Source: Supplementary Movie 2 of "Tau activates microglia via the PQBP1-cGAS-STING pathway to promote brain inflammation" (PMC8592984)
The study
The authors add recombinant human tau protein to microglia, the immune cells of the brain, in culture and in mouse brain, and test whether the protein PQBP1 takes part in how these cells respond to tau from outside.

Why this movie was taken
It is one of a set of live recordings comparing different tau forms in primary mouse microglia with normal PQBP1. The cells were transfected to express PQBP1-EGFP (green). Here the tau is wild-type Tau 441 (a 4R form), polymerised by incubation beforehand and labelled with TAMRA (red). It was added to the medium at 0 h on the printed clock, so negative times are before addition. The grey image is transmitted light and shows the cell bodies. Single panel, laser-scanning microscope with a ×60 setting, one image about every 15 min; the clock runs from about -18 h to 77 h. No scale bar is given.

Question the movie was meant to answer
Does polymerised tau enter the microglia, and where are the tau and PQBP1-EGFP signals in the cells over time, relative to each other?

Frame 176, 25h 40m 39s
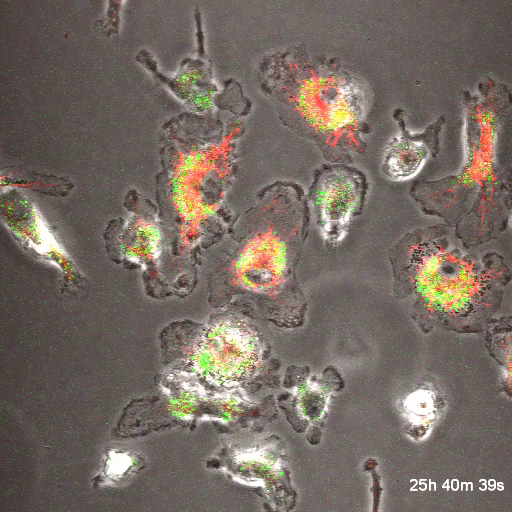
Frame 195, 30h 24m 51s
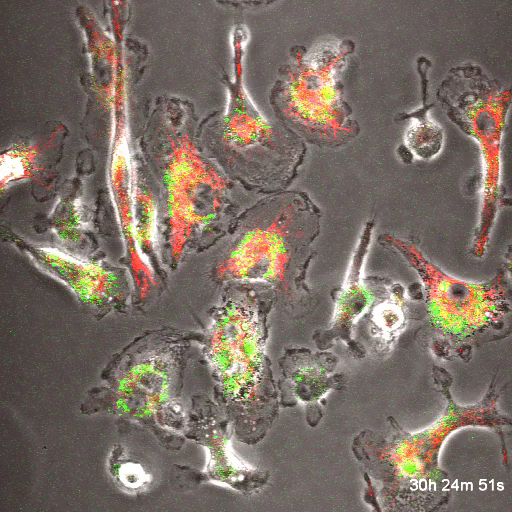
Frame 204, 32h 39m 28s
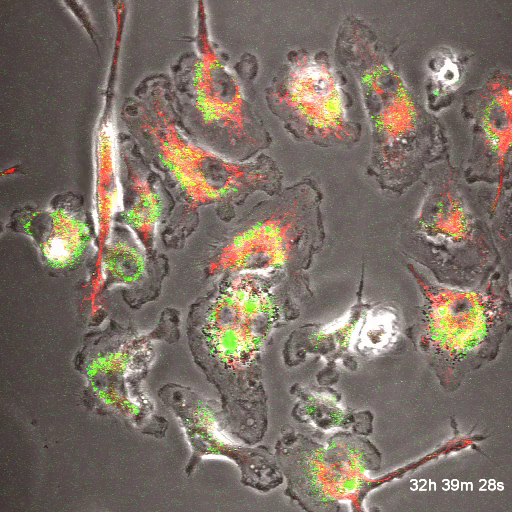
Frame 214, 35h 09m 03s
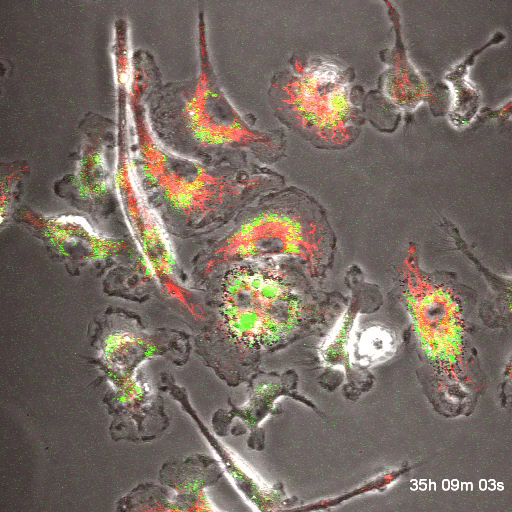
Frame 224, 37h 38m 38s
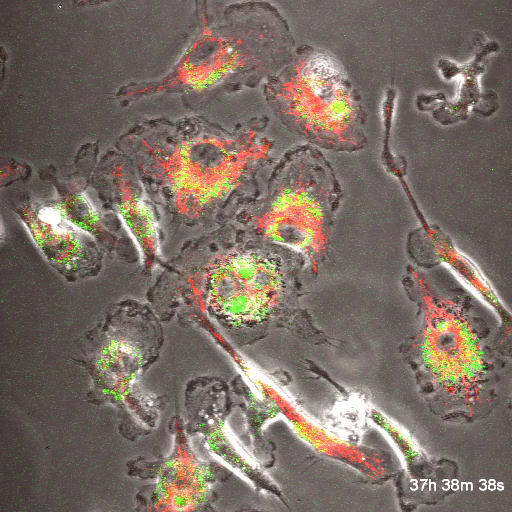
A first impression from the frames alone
Internalised polymerised tau forms long radial strands almost free of PQBP1-EGFP. Seen: TAMRA starts as a perinuclear mass, then short streaks at 14.5 h, and becomes radiating strands by 17-23 h that last for two days or more. They collapse when a cell contracts and align when it elongates, while PQBP1-EGFP stays perinuclear. Inference: the strands may be tubular endolysosomes, organelles lined up on microtubules, or tau that escaped to the cytosol and decorated microtubules. The last would be the most important, because wild-type 4R tau binds microtubules and cytosolic access would be needed for a cytosolic sensor to meet it. The delay of 14 h or more after entry fits either maturation or escape. Cell thinning also uncovers strands.

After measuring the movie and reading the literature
Tau label forms threads in microglia, organelle unknown
In one recording, after microglia took up labelled polymerised tau, some cells showed the red label not only as a clump beside the nucleus but also as thin threads reaching into their flat edges, perhaps inside thread-shaped organelles such as tubular lysosomes or mitochondria, which the movie cannot tell apart.

What this movie cannot say comes first: it has no organelle marker and no free-dye control, so the nature of the threads is untested, and everything below comes from one movie.

The threads themselves are seen. In thin parts of some microglia, red label forms fine, curved, sometimes branched lines outside the clump beside the nucleus. At 22.7 h about 5 of 14 red-visible cells show them by eye, and 1 of 14 has long isolated ones. A ridge detector finds none in 3 of 3 frames with no or faint red, and 54 segments at frame 320. It is not specific: it also fires in Movie 1, at counts overlapping the early part of Movie 2. The statement that neither of the other two movies shows threads rests on looking, and those movies differ in isoform, assembly, length and compression.

Three parts of the first reading need correcting. Timing: outward threads are visible at 6-9 h in two single-cell views, not first at 14.5 h, while rising brightness and flattening make later ones easier to see. PQBP1: late threads carry less green than the red mass in 16 of 16 frames, but more than their flanks in 16 of 16, and at frames 88 and 98 green is not reduced. They are poorer in PQBP1-EGFP, not free of it. Direction: there is no radial order before frame 145 and only weak order, about 0.25, later; another measure found none. Survival of single threads could not be followed.

My explanation is inference. Tubular endolysosomes holding tau or its fragments are most likely (about 45%), since activated macrophages and dendritic cells make such networks and microglial tau goes to lysosomes. Mitochondria stained by free or released dye are nearly as likely (about 35%): the shape fits and faint red reaches nearly all cells within 15 min. Cytosolic tau on microtubules is unlikely (about 8%): the threads are short and broken, and the supposed delay is gone.

Figure 2c shows these cells with unremarked red projections; Supplementary Figure 9d is too small to judge. The text describes a PQBP1-tau complex leaking diffusely after 13 h. In the clear cells the outer red is threadlike instead. The nearest paper opened is PMC6913987. What remains new is small: tau label making thread-shaped images in some microglia. A lysosome marker, a mitochondrial marker and free TAMRA would decide it.

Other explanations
1. Mitochondria stained by free or released TAMRA, or tau attached to them (about 35%). For: branched, wavy shape; faint perinuclear red in nearly all cells at 15 min; rhodamine relatives can stain mitochondria (abstracts only); dyes outlive the labelled protein. Against: carboxy-TAMRA is not a classic mitochondrial dye (general knowledge); Movie 1 with TAMRA-tau shows no threads by eye. A phase-image test was tried and failed through chroma artefacts.
2. Cytosolic tau decorating microtubules (about 8%). For: 4R tau binds microtubules (established); late radial order 0.25; cytosolic seeding near microtubules in other cells (PMC7614924, abstract). Against: short interrupted threads rather than a continuous array; early onset; nil early radial order.
3. ER or other organelle (about 8%). For: the paper places tau in ER, and green on threads is slightly above flank. Against: late threads are green-poorer than the mass.
4. Visibility (thinning, rising brightness) as the whole explanation of a change over time (about 4%); very likely a contributor. Pure image artefact is unlikely: 0 segments in 3 of 3 frames with no or faint red and curved threads within cell outlines, although some detector hits are texture.

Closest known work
Nearest: PMC6913987 (opened at passages): endolysosomes of LPS-activated macrophages and dendritic cells become tubular networks and hold fluid-phase dye. Same: phagocytes, thread-shaped cargo compartment, if these are lysosomes. Differs: LPS and dextran with lysosome markers; no tau, no microglia. Left as new: only that TAMRA-labelled polymerised tau makes threadlike images in some microglia, organelle unknown.
PMC12262714 (opened at passages): tau monomer and fibrils cleared via lysosomes in iPSC microglia; no threads in passages.
PMC13053939 (opened at passages): iPSC microglia degrade monomer, handle fibrils poorly; no tubular compartments in passages.
Not opened, abstracts only: PMC9130654 (tubular lysosome review); PMC3554599 and PMC9204777 (mitochondrial stains); PMC7614924 (seeding near microtubules).

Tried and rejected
Onset at 14.5 h: rejected. 'Almost free of PQBP1-EGFP': narrowed to 'poorer than the mass, late'; green is above flank in 16 of 16 late frames and not reduced at frames 88 and 98. 'Radial': nil before frame 145, weak later; pixel version gave no radial order. Ridge count as a specific thread detector: it also fires in Movie 1; first version included mass edges. Phase image for mitochondria: unusable. Single-thread persistence: no usable result. Collapse on contraction: not measured. Green-to-red normalisation and per-cell tracking were not done and no tool calls remain. No free-dye or monomeric Tau 441 movie is among the files.

